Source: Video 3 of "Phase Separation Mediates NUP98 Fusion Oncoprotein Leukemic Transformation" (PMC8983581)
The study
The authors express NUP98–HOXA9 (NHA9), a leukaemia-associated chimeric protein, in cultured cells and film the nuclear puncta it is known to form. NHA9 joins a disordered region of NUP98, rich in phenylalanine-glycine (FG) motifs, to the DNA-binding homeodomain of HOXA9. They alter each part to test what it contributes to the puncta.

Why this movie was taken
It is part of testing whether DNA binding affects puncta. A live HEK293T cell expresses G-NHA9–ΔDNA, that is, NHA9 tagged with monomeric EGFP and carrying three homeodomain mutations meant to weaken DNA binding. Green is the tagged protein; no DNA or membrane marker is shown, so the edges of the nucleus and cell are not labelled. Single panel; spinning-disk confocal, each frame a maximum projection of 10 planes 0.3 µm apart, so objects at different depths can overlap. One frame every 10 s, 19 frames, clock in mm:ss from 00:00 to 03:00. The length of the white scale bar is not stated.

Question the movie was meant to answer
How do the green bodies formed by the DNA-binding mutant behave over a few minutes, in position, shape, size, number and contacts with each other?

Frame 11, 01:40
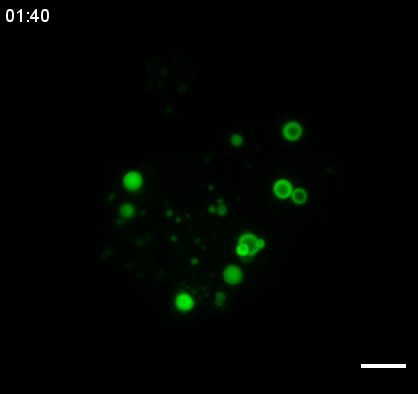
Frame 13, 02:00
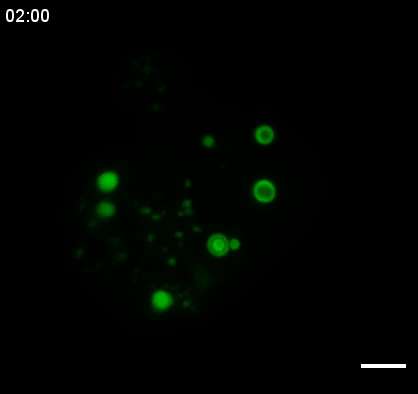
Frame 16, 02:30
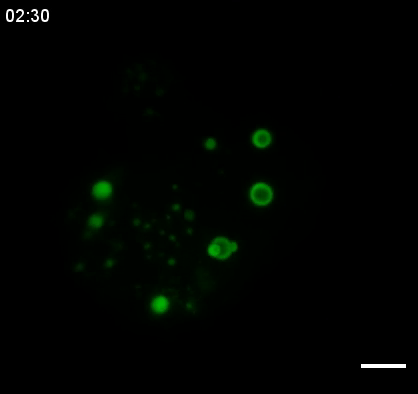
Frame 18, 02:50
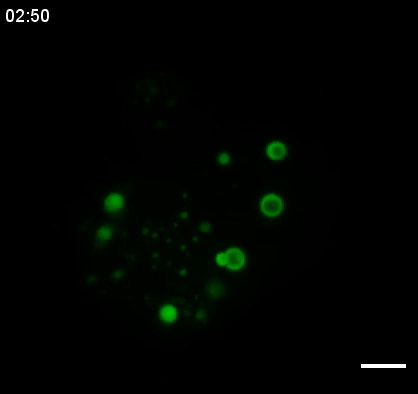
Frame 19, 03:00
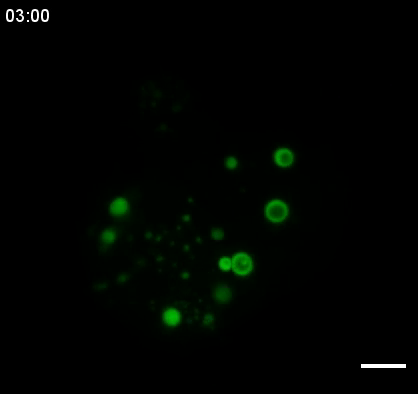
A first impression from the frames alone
A pattern-keeping field of small specks ringed by mobile large bodies. From 02:00 the central specks largely keep their arrangement while moving together, whereas the large bodies mostly lie around them and change spacing. The areas between the upper shells contain few specks. Inference: the specks may be nuclear and restrained by chromatin or nuclear crowding, and the large bodies cytoplasmic, where growth and fusion are less restricted. Thus the weakened homeodomain might partly mislocalise the protein, or residual DNA binding might remain. Homeodomains often overlap nuclear-localisation sequences, so mutations there can affect import; whether these do is not shown.

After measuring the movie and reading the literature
Central specks drift and turn together
In one cell making a DNA-binding mutant of a leukaemia protein, eight small central droplets drift and turn largely as one patch while most of the seven large droplets do not share the turn, which fits specks inside a rotating nucleus, although nothing in the movie marks the nucleus.

The decisive test, a DNA or envelope marker in this cell, cannot be run, and the test of greater freedom of the large bodies came out weak. Pair distances change less among specks than among large bodies (1.81 against 2.86 px over 60 s), but shuffling bodies between groups gives p = 0.14. With only shared translation removed, both groups move equally, 7.2 px over 60 s. An earlier version of this comparison wrongly included the scale bar and is withdrawn.

What does separate the groups is a shared turn. When rotation is allowed, the position of each speck is predicted from the others far better: error falls from 7.2 to 3.0 px, in 8 of 8 specks. The seven large bodies gain nothing as a group, 7.2 to 7.4 px. Speck rotation predicts five of the six large bodies with repeated windows worse than translation does in most windows; body 13 is the exception, following it in 6 of 11. Patch registration, which does not rely on tracking, also finds a turn. Limits remain: few specks, overlapping windows, two of five bootstrap intervals that include zero, and a contribution near the frame 12-13 jump. The pattern is present before 02:00, and the large bodies make only an incomplete ring.

A nucleus that drifts and turns with the specks inside it would explain this simply, with the far upper-right bodies outside. Diffuse green is higher around the specks, and the paper says that this mutant forms bodies in both compartments. But this is inference. Large dark-centred bodies sit inside a stained nucleus in Fig. 2A, and both bodies in Fig. 5C lie over a nucleus, so a large or hollow body need not be cytoplasmic. The bright zone here may well hold several large bodies.

The reader's further proposals, impaired import and residual DNA binding, are untested: the supplement gives the mutations and a faint residual gel shift, but import was not measured in the passages read.

The source uses this movie only for a fusion (Suppl. Fig. 2B). Restraint of condensates by chromatin is known from simulation and engineered condensates. What is left as new is a shared turn of specks, seen in one cell of one movie; no other opened movie (0 of 4) can test it. Filming this mutant with DNA and envelope markers would settle it.

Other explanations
1. Same compartment: specks and most large bodies in one nucleus, specks embedded and large ones freer. For: Figs 2A and 5C show large bodies in nuclei; bright zone contains several. Against: shells 5, 78 and 9 are in a dimmer area and do not share the turn. About 25%.
2. Specks form a cytoplasmic or perinuclear cluster that turns as a unit, nucleus elsewhere. For: no marker. Against: higher diffuse signal around specks. About 10%.
3. Apparent turn from cell deformation, changing depth in the projection, or linking error. For: frame 12-13 jump, few specks, intervals touching zero. Against: 8 of 8 leave-one-out errors fall, patch correlation agrees. About 10%.
Size alone: smaller bodies should diffuse faster, which does not explain a shared turn.

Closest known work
PMC8983581 (opened, source; nearest for the system): both compartments already stated; what is left is the shared turn of specks in this one cell.
PMC8613291 (opened, passages; nearest for mechanism): simulations in which chromatin slows nucleolar droplet coalescence and causes subdiffusion; cites direct observation for model condensates. Differs: no rotation, no comparison with cytoplasm in passages read.
PMC12254321 (opened, passages): engineered nuclear condensates with diffusive exponent about 0.5 and slow coarsening; different protein.
PMC2725295 (opened, passages): N51S DNA-binding mutant of NUP98-HOXA9; transcription and transformation, no motion.
PMC3694108 (opened, passages): dynein light chain binds NUP98-HOXA9; no motion of this kind seen.
PMC10541124: abstract opening only, not opened.

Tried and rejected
Withdrawn: large-body numbers of a check (scale bar tracked by mistake). Rejected: pair-distance change as proof (p = 0.14-0.31); fractional distance change (equal); translation-only motion (equal); size or hollowness as a sign of compartment. Small peripheral bodies looked mobile (4.83 px at 60 s, 9 pairs) but are dim and prone to mislinking. Neighbour's turn rests on 3-4 faint spots. Movie 1 and 2 tracking is unreliable. The literature search gave nothing on an import signal at these residues.

